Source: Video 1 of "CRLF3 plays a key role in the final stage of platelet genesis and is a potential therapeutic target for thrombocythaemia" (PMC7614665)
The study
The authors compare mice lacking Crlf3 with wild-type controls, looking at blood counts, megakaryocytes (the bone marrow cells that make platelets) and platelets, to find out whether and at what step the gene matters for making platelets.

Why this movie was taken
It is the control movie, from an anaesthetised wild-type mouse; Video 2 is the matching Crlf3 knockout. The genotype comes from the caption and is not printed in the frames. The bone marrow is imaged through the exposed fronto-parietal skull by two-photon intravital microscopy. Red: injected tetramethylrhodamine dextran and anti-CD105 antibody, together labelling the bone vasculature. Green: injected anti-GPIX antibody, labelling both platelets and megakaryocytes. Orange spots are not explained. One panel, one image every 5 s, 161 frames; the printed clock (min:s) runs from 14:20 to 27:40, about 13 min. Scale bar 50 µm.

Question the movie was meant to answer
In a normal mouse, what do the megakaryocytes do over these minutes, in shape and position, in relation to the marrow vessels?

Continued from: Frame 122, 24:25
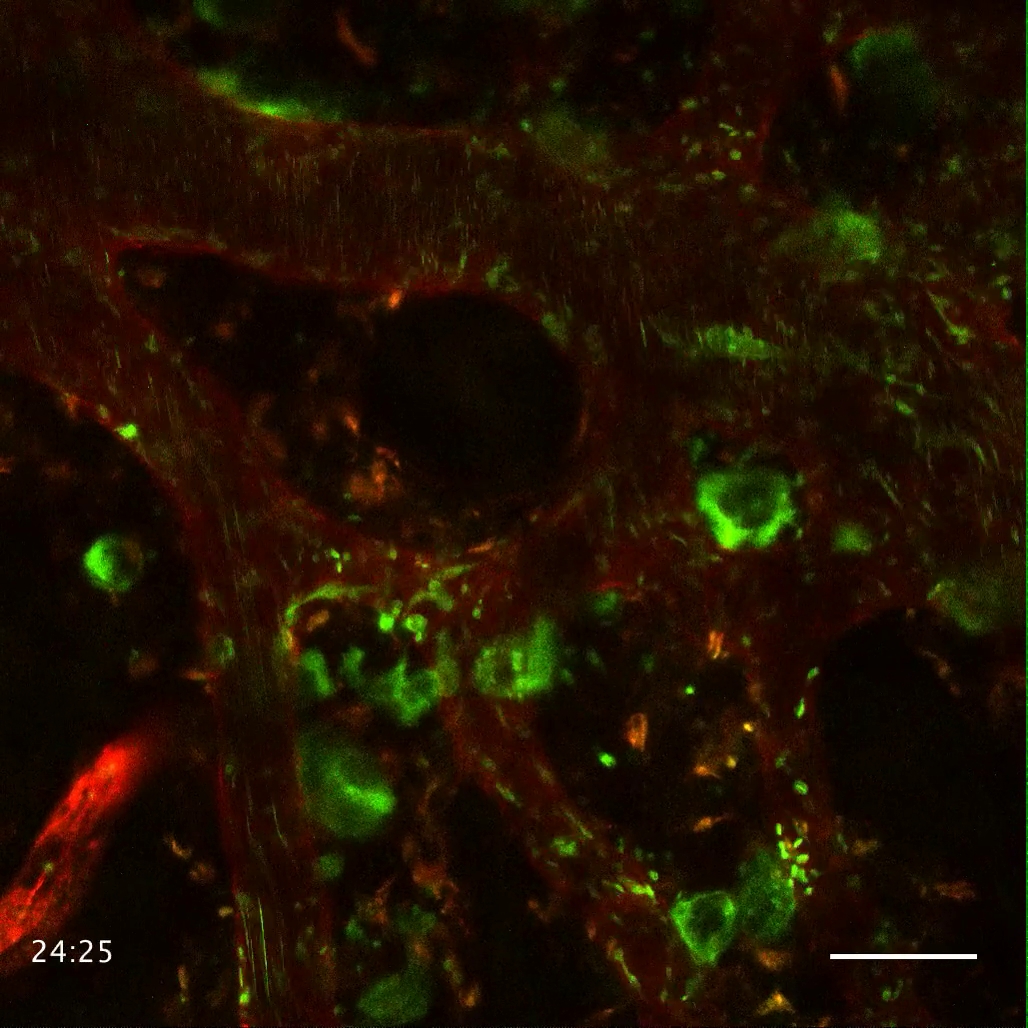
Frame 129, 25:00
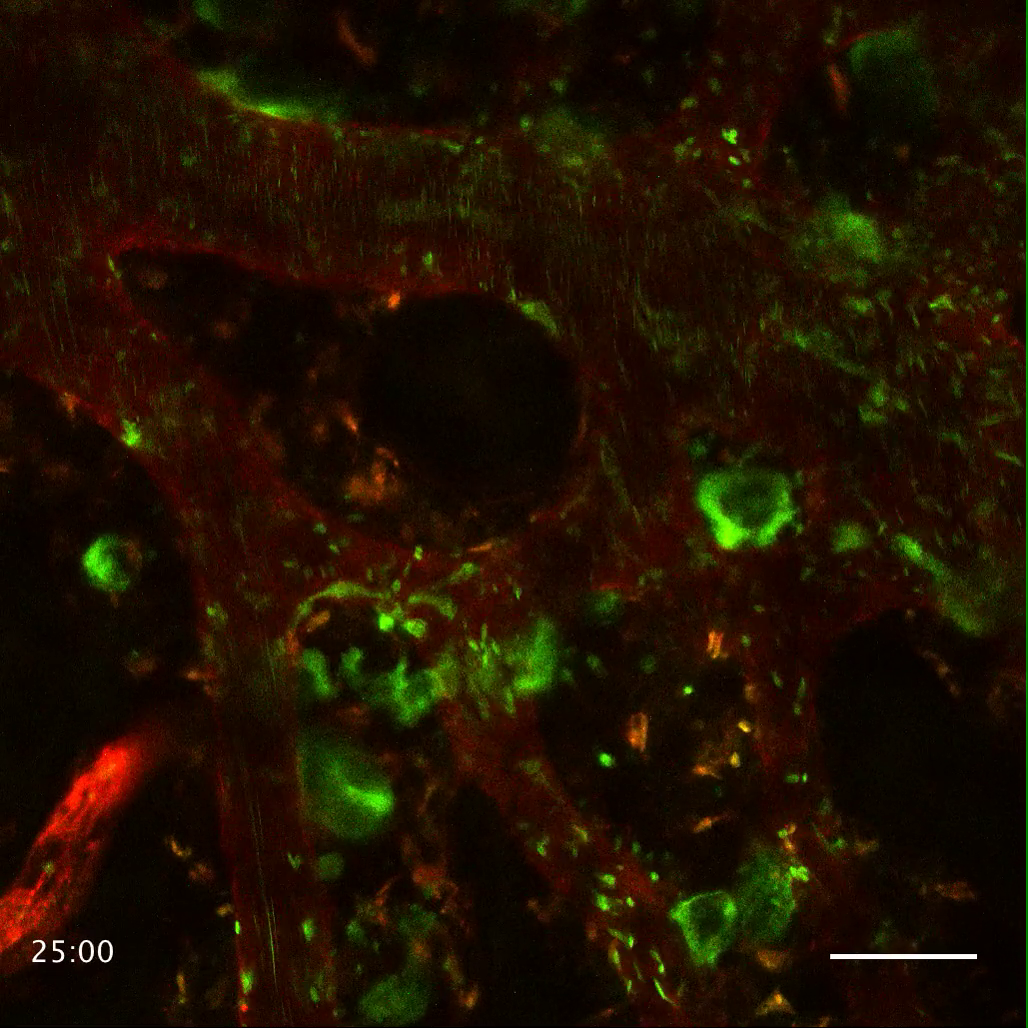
The hazy patch at the right-hand island pushes out a new lobe at the site where the earlier protrusion left. It broadens and sharpens at 24:30–24:40, a blunt projection then rises from its vessel side, and by 25:00 the tip has advanced by roughly 20 µm to lie about 40 µm from the patch's base. Because it emerges continuously from the patch, a renewed megakaryocyte protrusion fits better than a newly caught piece, although material that had just reached the patch could be deforming in flow.

The large body in the broad sinusoid travels on as a tapered strand about 40 µm long, slowing to 2–3 µm/s or less by 24:40, then pales and fades as it nears the far side, as a single fragment leaving the plane would.

The other megakaryocytes remain seated. The crowd beside the oval cell thins within 5 s, regathers by 24:40 and shrinks to a few bodies, so most of those platelets were only briefly held. The patchy junction megakaryocyte's vessel side is crossed by short streaks in the last 5 s while its far edge persists; passing platelets are likelier than sudden release. The junction strand and its beads stay.

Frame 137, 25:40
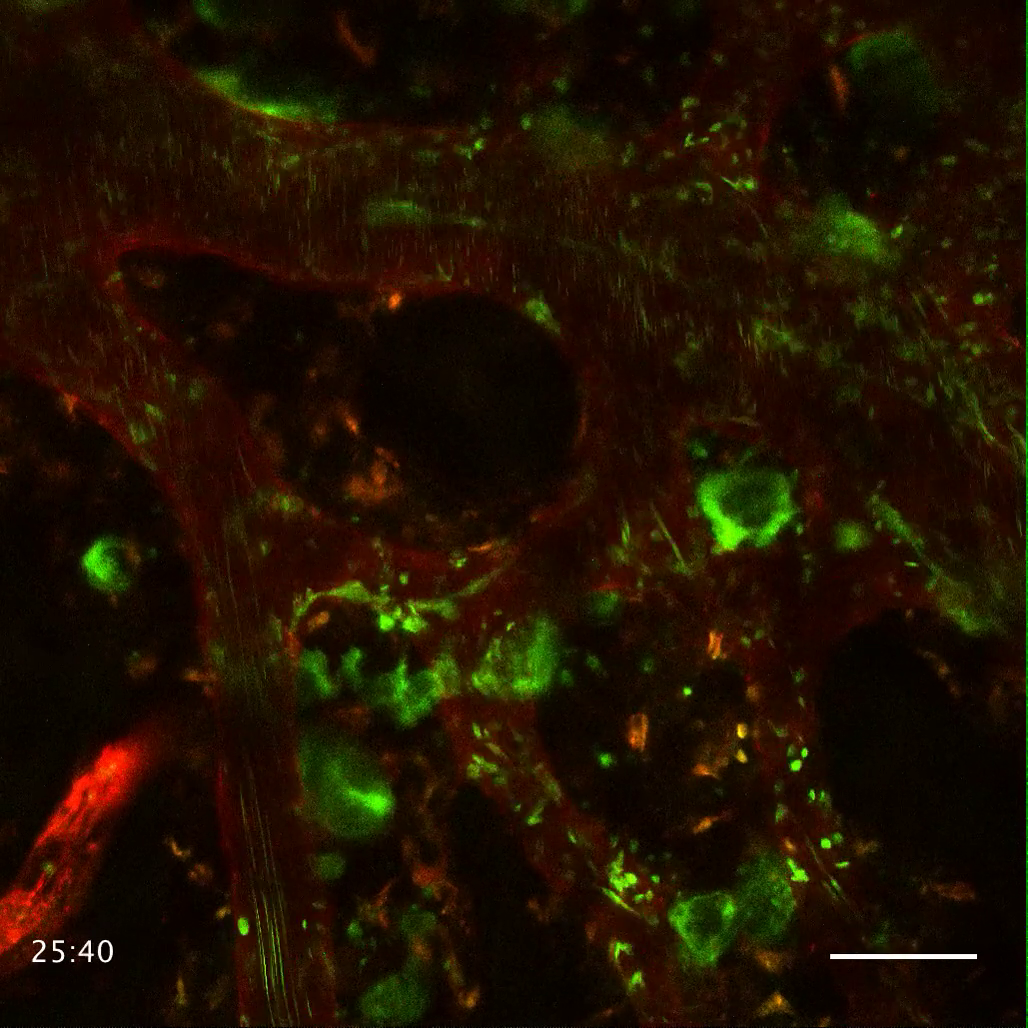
The new protrusion at the right-hand island lengthens and thins. Its blunt tip looks separate from the hazy patch at 25:10, but from 25:15 a fine thread joins them again, so part of the shaft had probably left the plane. Between 25:00 and 25:40 the tip goes from about 40 to nearly 60 µm from the patch's base. A swollen tip on a thin shaft is the shape of a proplatelet drawn out from a larger protrusion; stretching by flow may contribute, and the parent cell body is not resolved.

The other megakaryocytes remain seated. The patchy junction cell regains a coherent, rounded vessel side from 25:15, so the streaks seen across it at 25:00 were probably passing platelets. In the broad sinusoid a pale, tapered body about 40 µm long appears beyond the central island from 25:25 and barely moves, perhaps the large fragment that faded earlier.

In the branch beside the touching pair, faint strands appear at 25:20–25:25, then a thick curved body about 25 µm long lies there at 25:35 and is gone 5 s later, suggesting a fragment or clumped platelets in transit. In the right-hand branch, rounded, platelet-sized bodies keep arriving, consistent with slow flow.

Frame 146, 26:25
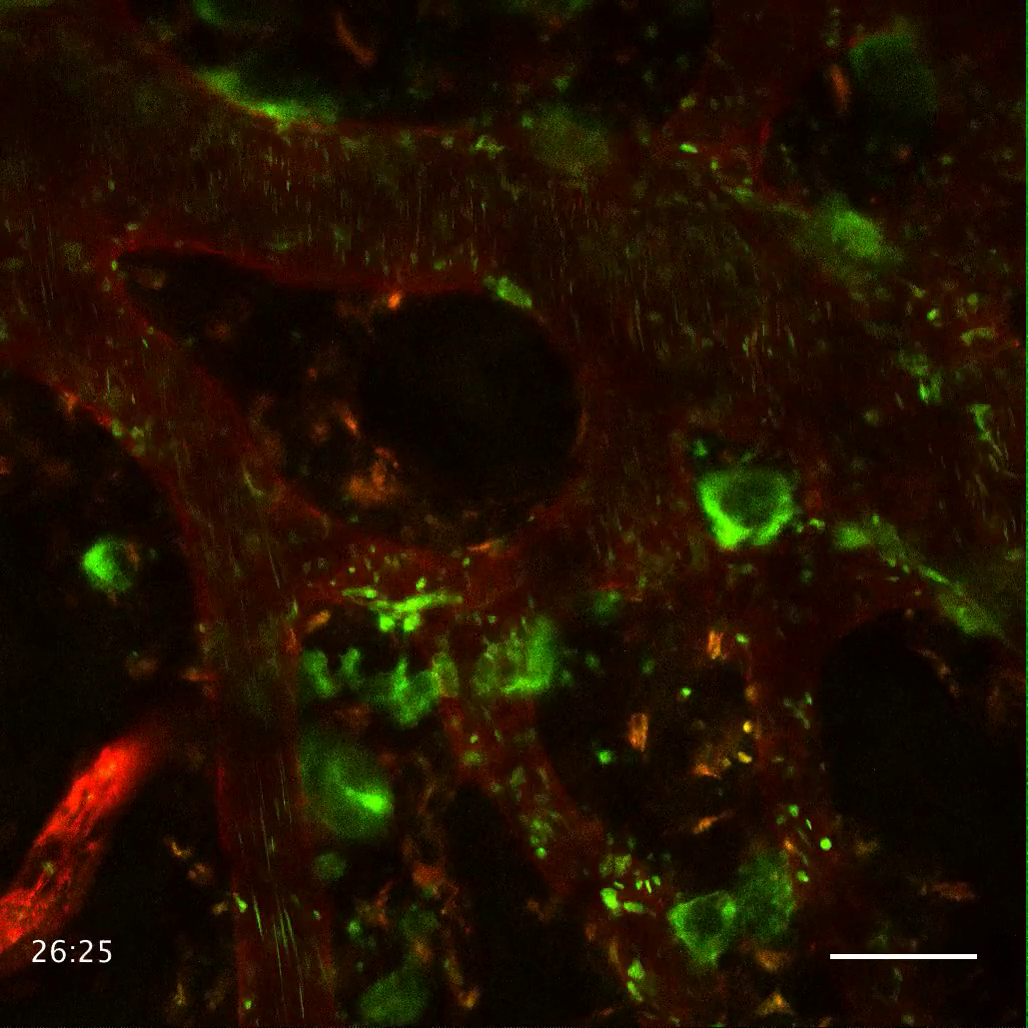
The proplatelet candidate at the right-hand island stays joined to the hazy patch but gains no length, its tip remaining about 50–55 µm from the base. Its shaft bends toward the oval beside the bright-rimmed megakaryocyte, as a flexible, anchored process would in flow.

A second possible extension begins at the bright-rimmed cell itself. A small bead on its edge is joined from 26:05 by one or two more in the gap of about 12 µm between the cell and the oval, and they stay there. They could be a short beaded process or platelets sticking in the gap.

The pale tapered body in the broad sinusoid creeps about 10 µm from 25:40 to 25:50, then moves about 20 µm in each 5 s step and is gone by 26:05, as a fragment dragging near the wall and then swept away might. On the central island's wall, the small body slides about 12 µm in 45 s, or 16 µm/min; monocytes crawling on other endothelia move at 10–16 µm/min (PMC3898614), so a crawling cell carrying platelets fits, with a rolling fragment still possible.

The junction strand loses the ends of its arc by 26:10, leaving a shorter bright segment over the same beads. Other megakaryocytes hold their places.

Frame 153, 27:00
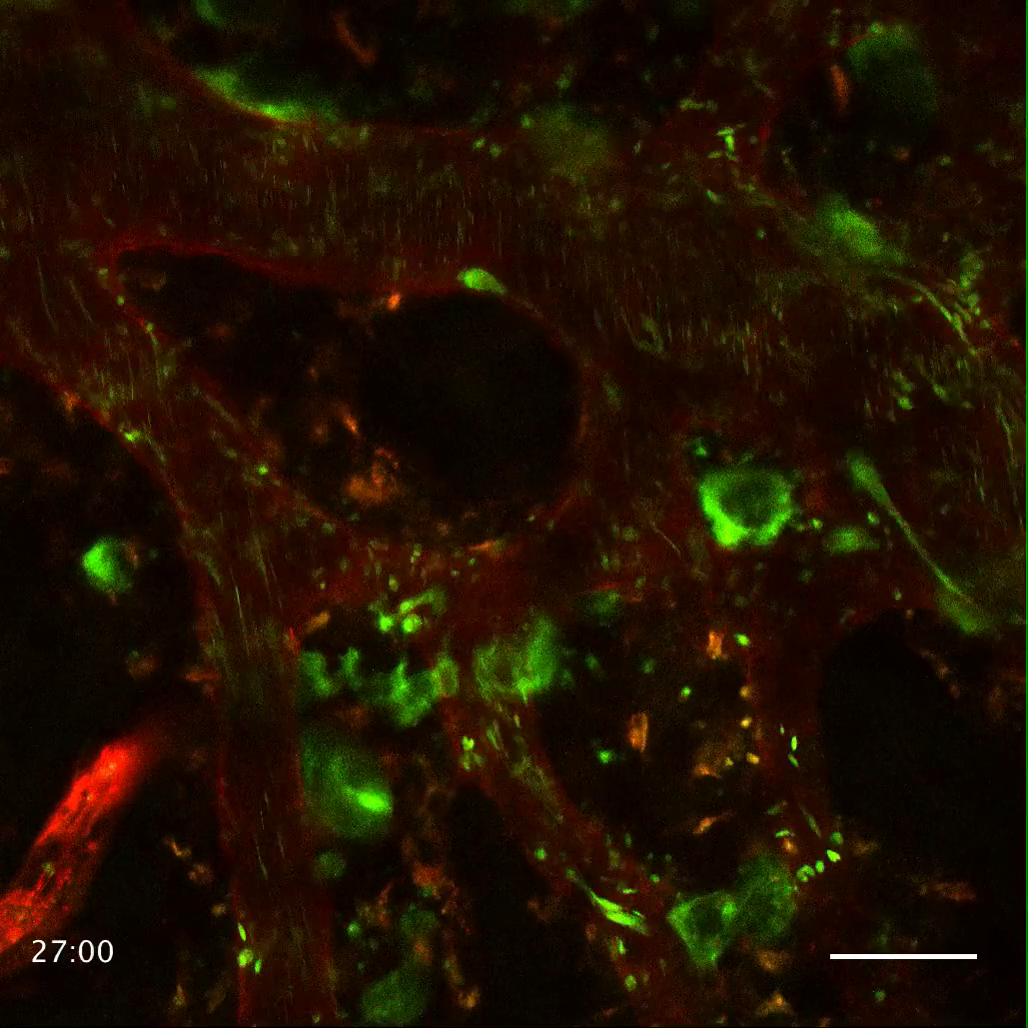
The strand at the right-hand island is now a convincing proplatelet. Its lower end stays at the hazy patch, while between 26:40 and 26:50 its swollen free end swings away from the oval beside the bright-rimmed megakaryocyte and straightens. By 27:00 it is a thin shaft with a bulbous tip about 70 µm from the patch's base, up from about 50 µm at 26:45. That shape is typical of proplatelets, and the swing fits a tethered process in flow. Some 20 µm in 15 s is far too fast for slow cytoskeletal growth alone, so pulling by flow, or more of it entering focus, must contribute. The parent cell body is unseen.

The bead between the bright-rimmed cell's edge and the oval keeps its place, so something holds it there.

On the central island's wall, the small body slides another 10 µm or so and becomes teardrop-shaped with a trailing tail, favouring a crawling cell carrying platelets. The junction strand breaks up while its beads remain, so only the beads are firmly held. The megakaryocyte bodies stay seated; the tapered piece beside the touching pair and the streaks trailing from the upper-right cell may be passing material.

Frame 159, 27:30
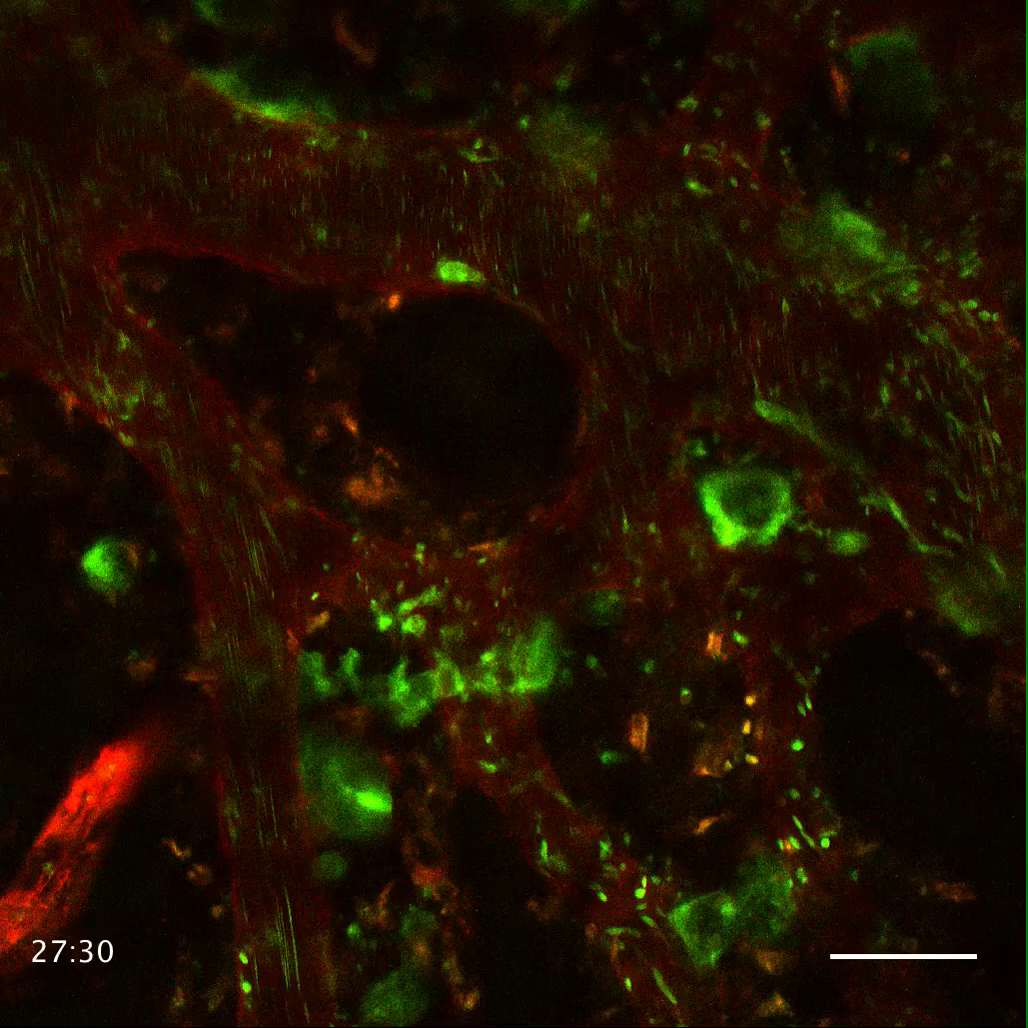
The proplatelet at the right-hand island is drawn far into the broad sinusoid. Its swollen tip advances past the bright-rimmed megakaryocyte from about 70 to 106 µm from the patch's base in 30 s, roughly 70 µm/min, along the route taken by the protrusion that left this site earlier. Microtubule-driven elongation in culture is only of the order of micrometres per minute, so flow must be stretching it, or hidden length is entering focus. Until 27:25 the shaft is continuous with the patch. At 27:30 its brighter lower part ends in a small hook roughly 20 µm short of the patch, which could be the start of a break there, or a dip out of focus.

Beads now form a fine row from the bright-rimmed cell's edge toward the neighbouring oval, strengthening the idea of a short process between them.

The megakaryocyte bodies stay seated. The streaks trailing from the upper-right cell and the tapered piece beside the touching pair are gone, so both were passing material. In the right-hand branch, one platelet-sized body holds its position from 27:15 while others turn over, direct support for brief adhesion. The central island's wall body creeps another 8 µm or so, still consistent with crawling.

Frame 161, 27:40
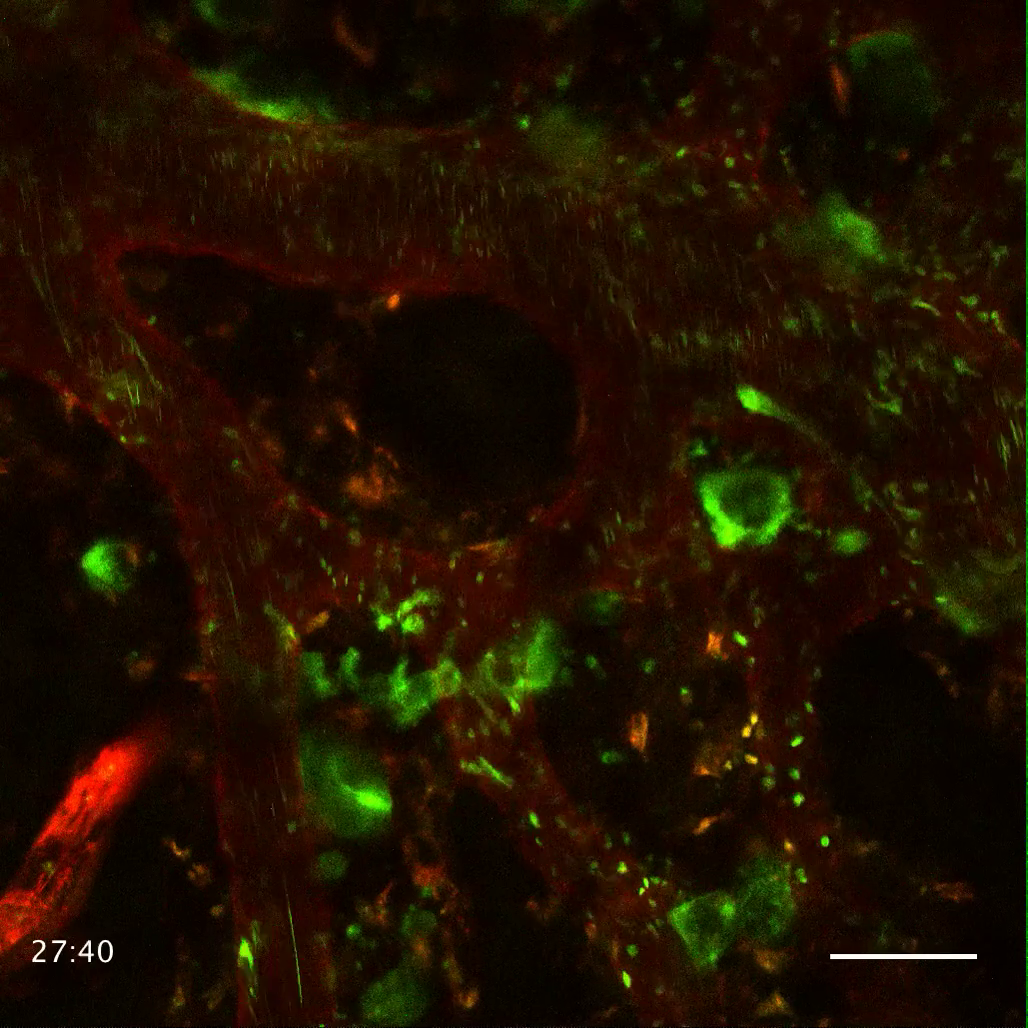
The proplatelet now looks as if it is separating from its base: its swollen tip moves about 8 µm further in 10 s and brightens, with a tapering tail, while the stretch next to the hazy patch fades into scattered pieces. An earlier protrusion left the same patch at about 16:00 and took the same path, which makes breakage under flow more likely; the lower shaft may still only have left focus, so release is not proven this time.

The bright-rimmed cell keeps its beaded link of about 12 µm, which now spans the gap to the neighbouring oval. Beads have stood in this gap since 26:05, so it could be a short proplatelet rather than passing platelets.

The central island's wall body is present at 27:35 and gone 5 s later. It had crept steadily along the curved wall for more than 8 min, which favours an adherent cell or fragment that finally detached; its predecessor was lost at nearly the same point.

Over these 13 min, the wild-type megakaryocyte bodies stay seated by the sinusoids without rupture. One margin site twice extends long protrusions into the blood, one pulling away and one nearly so, amid constant platelet traffic.

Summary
Megakaryocytes in this marrow sit beside or overlapping perfused sinusoids, positioned to deliver platelets directly into blood. From 14:20 to 27:40 the large GPIX-positive cell bodies hold their places without rupture, as expected from earlier intravital work in which megakaryocytes barely move (PMC5527048), while platelets pass in bursts that often turn over within 5 s. Production is concentrated at one site. At the right-hand island, a protrusion about 10 µm wide and 50 µm long, joined to a hazy patch that is probably the edge of a megakaryocyte, pulls away between 15:55 and 16:00; a body about 35 µm long moves on past the bright-rimmed cell. From 24:30 the same patch pushes out another lobe. It thins into a shaft with a swollen tip, reaching about 40 µm from the patch's base at 25:00, 70 µm at 27:00 and 114 µm at 27:40, the last part far too fast for microtubule-driven growth, so flow must be pulling it or hidden length entering focus. By the end its lower shaft has faded and it may be breaking free. A third large body, 55–65 µm long and of unseen origin, crosses the broad sinusoid from 24:15 with its swollen end leading.

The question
The movie answers this partly. Position is clear: megakaryocytes keep their places relative to the vessels for 13 min (compare 14:20, 19:50 and 27:40). Shape change is mainly extension into the blood: one protrusion detaches at about 16:00 and one proplatelet grows long between 24:30 and 27:40, with a short beaded link at the bright-rimmed cell from 26:05. The patch's cell body is not resolved, so the parent cell is inferred. The cell bodies themselves change little: the touching pair dims and its ring closes, but focus drifts there at the same time, and abrupt focal shifts at about 14:45 and 18:50 explain other apparent changes. One optical section of one field cannot give a normal rate of platelet production, and this movie alone cannot show what Crlf3 does.

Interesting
1. One site extends twice, at 14:20–16:00 and 24:30–27:40, and both pieces follow the same path downstream. One megakaryocyte may shed repeatedly, or drifting material may catch there; a piece from outside the field met the patch just before the second extension. The recurrence is clear, its cause a guess. Fast z-stacks with a cytoplasmic megakaryocyte reporter would show whether the shaft joins a cell.

2. A GPIX-positive body creeps about 70 µm around the central island's wall from about 18:50 to 27:35, on average 8 µm/min, then vanishes within 5 s. The speed approaches that of monocytes crawling on other endothelia (10–16 µm/min, PMC3898614), but it could be a sticky megakaryocyte fragment. Slow wall contact is well supported, identity unknown. Leukocyte and nuclear labels would separate them.

3. Small bodies repeatedly gather in the right-hand branch beside the oval megakaryocyte (19:50, 24:25), and one holds its position at 27:15–27:30. Recurrence is clear; slowed flow, brief adhesion or local release could explain it. Fast line scans with tracer beads, plus blocking platelet adhesion, would distinguish these.

